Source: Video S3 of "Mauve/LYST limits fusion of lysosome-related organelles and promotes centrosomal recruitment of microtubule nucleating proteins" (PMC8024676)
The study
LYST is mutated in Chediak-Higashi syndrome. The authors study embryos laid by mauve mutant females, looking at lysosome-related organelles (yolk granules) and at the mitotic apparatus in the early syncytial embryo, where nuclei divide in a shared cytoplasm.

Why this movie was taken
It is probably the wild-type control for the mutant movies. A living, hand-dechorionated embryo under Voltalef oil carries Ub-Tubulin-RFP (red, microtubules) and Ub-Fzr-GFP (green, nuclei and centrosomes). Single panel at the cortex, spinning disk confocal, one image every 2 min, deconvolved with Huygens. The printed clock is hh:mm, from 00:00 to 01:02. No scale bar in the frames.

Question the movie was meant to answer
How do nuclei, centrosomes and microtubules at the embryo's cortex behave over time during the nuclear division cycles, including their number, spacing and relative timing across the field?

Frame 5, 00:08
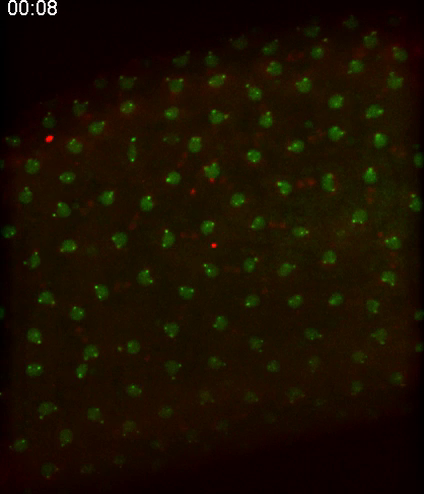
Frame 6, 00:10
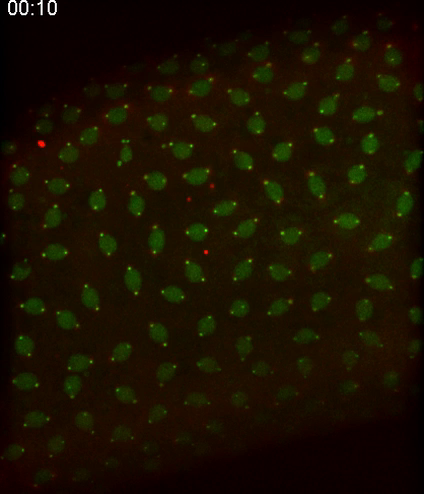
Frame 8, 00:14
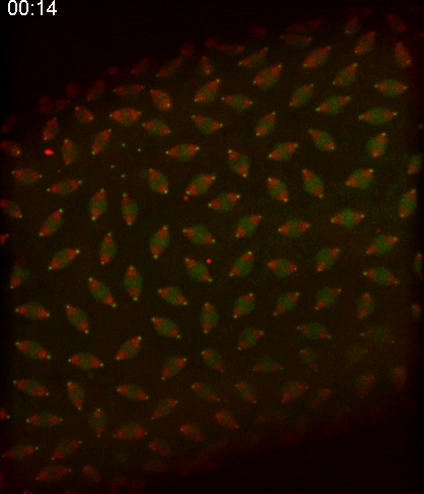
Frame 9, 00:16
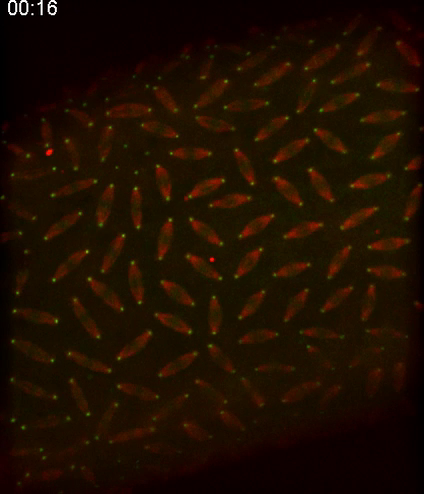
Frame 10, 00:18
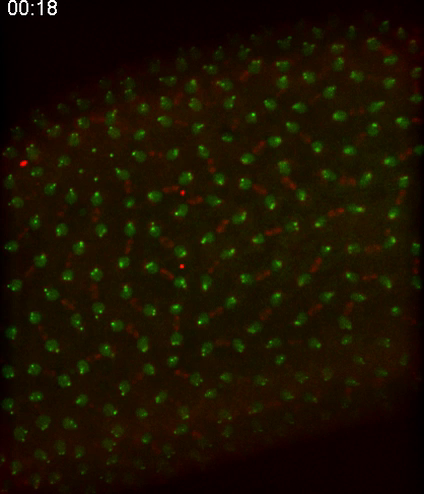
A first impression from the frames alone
Four orphan centrosomes keep Fzr and interphase tubulin but build no mitotic aster, and two of them split one exit late. Frames: the failed division leaves four Fzr-positive centrosomes that lose their nucleus by 00:14. At 00:20-00:24 they hold about as much core tubulin as neighbouring centrosomes, yet they show no aster or halo when neighbours build spindles or mature (00:14, 00:28, 00:46). They stay four single spots through the 00:18 exit, when neighbours split. At 00:32 two become doublets, which separate to give six. Known: Chk2-dependent centrosome inactivation with nuclear fallout removes mitotic function, and centrosomes can replicate without nuclear division. Inference: interphase microtubule retention, mitotic maturation and splitting are separable here, with maturation the most dependent on a healthy nearby nucleus or the most suppressed by damage. The late, unequal splitting (two of four) is the least explained part; older and younger centrosomes might differ.

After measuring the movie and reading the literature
Four nucleus-free centrosomes skip one splitting round
In one wild-type fly embryo, four centrosomes left by one failed nuclear division gather almost no microtubules in the next two mitoses, do not visibly split after the first, and two of the four split after the second, giving six.

What cannot be tested comes first. This movie has no centriole, PCM or damage marker and no z-stack, so the cause is open, and the splitting pattern rests on one group of four centrosomes.

One nucleus fails to divide. Its spindle is stunted at 00:04-00:06, each pole is a pair by 00:10, and by 00:12 four centrosomes stand with no nucleus in view. Figure 3C matches this movie, so this is the wild-type control.

The first reader's description holds. In all four mitotic frames measured, tubulin around all four orphans is near background (-1 to 4 grey levels against neighbour medians of 18-23), below every neighbour (n=13-27). Some neighbour signal is spindle, but at 00:26 neighbours show asters before spindles, and there orphan Fzr is brighter than the neighbour median. At 00:16 orphan Fzr is also low, so a partial focus effect there is possible. In the interphase between, the tubulin core matches or exceeds the neighbour median; part may be bleed-through, though the red/green ratio rises towards 00:24. At 00:12 the core was already low, so tubulin is not kept throughout.

At the 00:18 exit neighbouring nuclei carry pairs by eye; 0 of 4 orphans split. My automated neighbour count proved unreliable. At 00:32 two elongate (2.8 and 2.0 px against 1.4), and at 00:34 there are six. The quartet keeps its shape and adjacent nuclei have their own pairs, so the spots are probably not borrowed. One of each sister pair splits; chance gives that two times in three.

Loss of asters with loss of the nucleus is known. The paper shows it in mauve mutants and notes sporadic fallout in wild type; another opened paper summarises Chk2-linked inactivation and free centrosomes duplicating independently of nuclei. Chk2 is untested here.

Fzr spots are not centrioles, so a missed split may be late separation. Other cases do not repeat the pattern: in a second failed nucleus in this movie 2 of 2 centrosomes split, clearly paired about 4 min after neighbours, and in mutant Video S4 orphans without asters look roughly doubled one cycle later, by eye only. Partial splitting is therefore seen in 1 of 2 groups here and 0 of 2 other movies.

I read this as a clear spontaneous wild-type example of a known phenomenon. What is left as new is the timing in one group. That a nucleus, or centriole age, controls it is inference. A centriole marker with Asl or PCM, every 20-30 s in z, would decide.

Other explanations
1) Separation is late because no nucleus or aster force pulls pairs apart (about 0.5, compatible with the best explanation). For: Fzr spots are not centrioles; the second failed nucleus (f15, near 205,212) pairs its spots clearly at f19, neighbours at f17 (by eye). Against: that nucleus was still present, and its 2 of 2 split, so it does not reproduce the skip.
2) Duplication or licensing fails in half, perhaps by centriole age (about 0.2-0.3). For: one of each sister pair split; Asl licenses new centrioles in embryos (PMC4046630). Against: chance gives one per pair 2 times in 3; 2 of 2 split in the second group; S4 orphans look doubled; no age marker.
3) Focus/depth artefact (about 0.05). Against: green core is above the neighbour median at f14. For: lower green at f9.
4) Borrowed spots or tracking swap (about 0.07). Against: geometry is kept f16-f18. For: 2 min sampling and 15-25 px drift at f15-f17.
5) Interphase red core is partly bleed-through. Not excluded for the 0.3 floor; the rising red/green ratio to f13 argues that it is not all.

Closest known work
Nearest opened: PMC8024676 (source): same MTOC inactivation and NUF in mutants, sporadic NUF in wild type. PMC3154958 (opened by passages): free centrosomes arise by detaching or by duplicating independently of nuclei; damage inactivates centrosomes and the nucleus sinks, through Chk2 (it cites Sibon 2000, Takada 2003, Archambault & Pinson 2010; none of these opened). It concerns polo/PP2A mutants. Left as new: only the timing in one wild-type group, one round missed and then 2 of 4 splitting. PMC4046630 (opened by passages): new centrioles without Asl do not duplicate, old ones do; an antibody block, so a lead only. PMC4051582 (opened by passages): uncoupled DNA and centrosome cycles in luna embryos. PMC10898259 (searched for fallout terms, no match). PMC9210305 (abstract only): separation can be impaired while duplication is not required to fail.

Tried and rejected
Automatic orphan counts in Video S4: 52-160 noise spots, discarded. Automatic spots-per-blob in the main movie: gives 20 of 40 blobs with at least 2 spots at f16, so not used as a doublet measure. Third round at f25-f29: a cluster of perhaps eight or more spots at f26 mixes with spindle poles and drift; no claim. Earlier Fzr brightness does not predict which split (f11 A 96, B 82, C 121, D 115). A faint nucleus near (170,139) at f5 could not be followed.

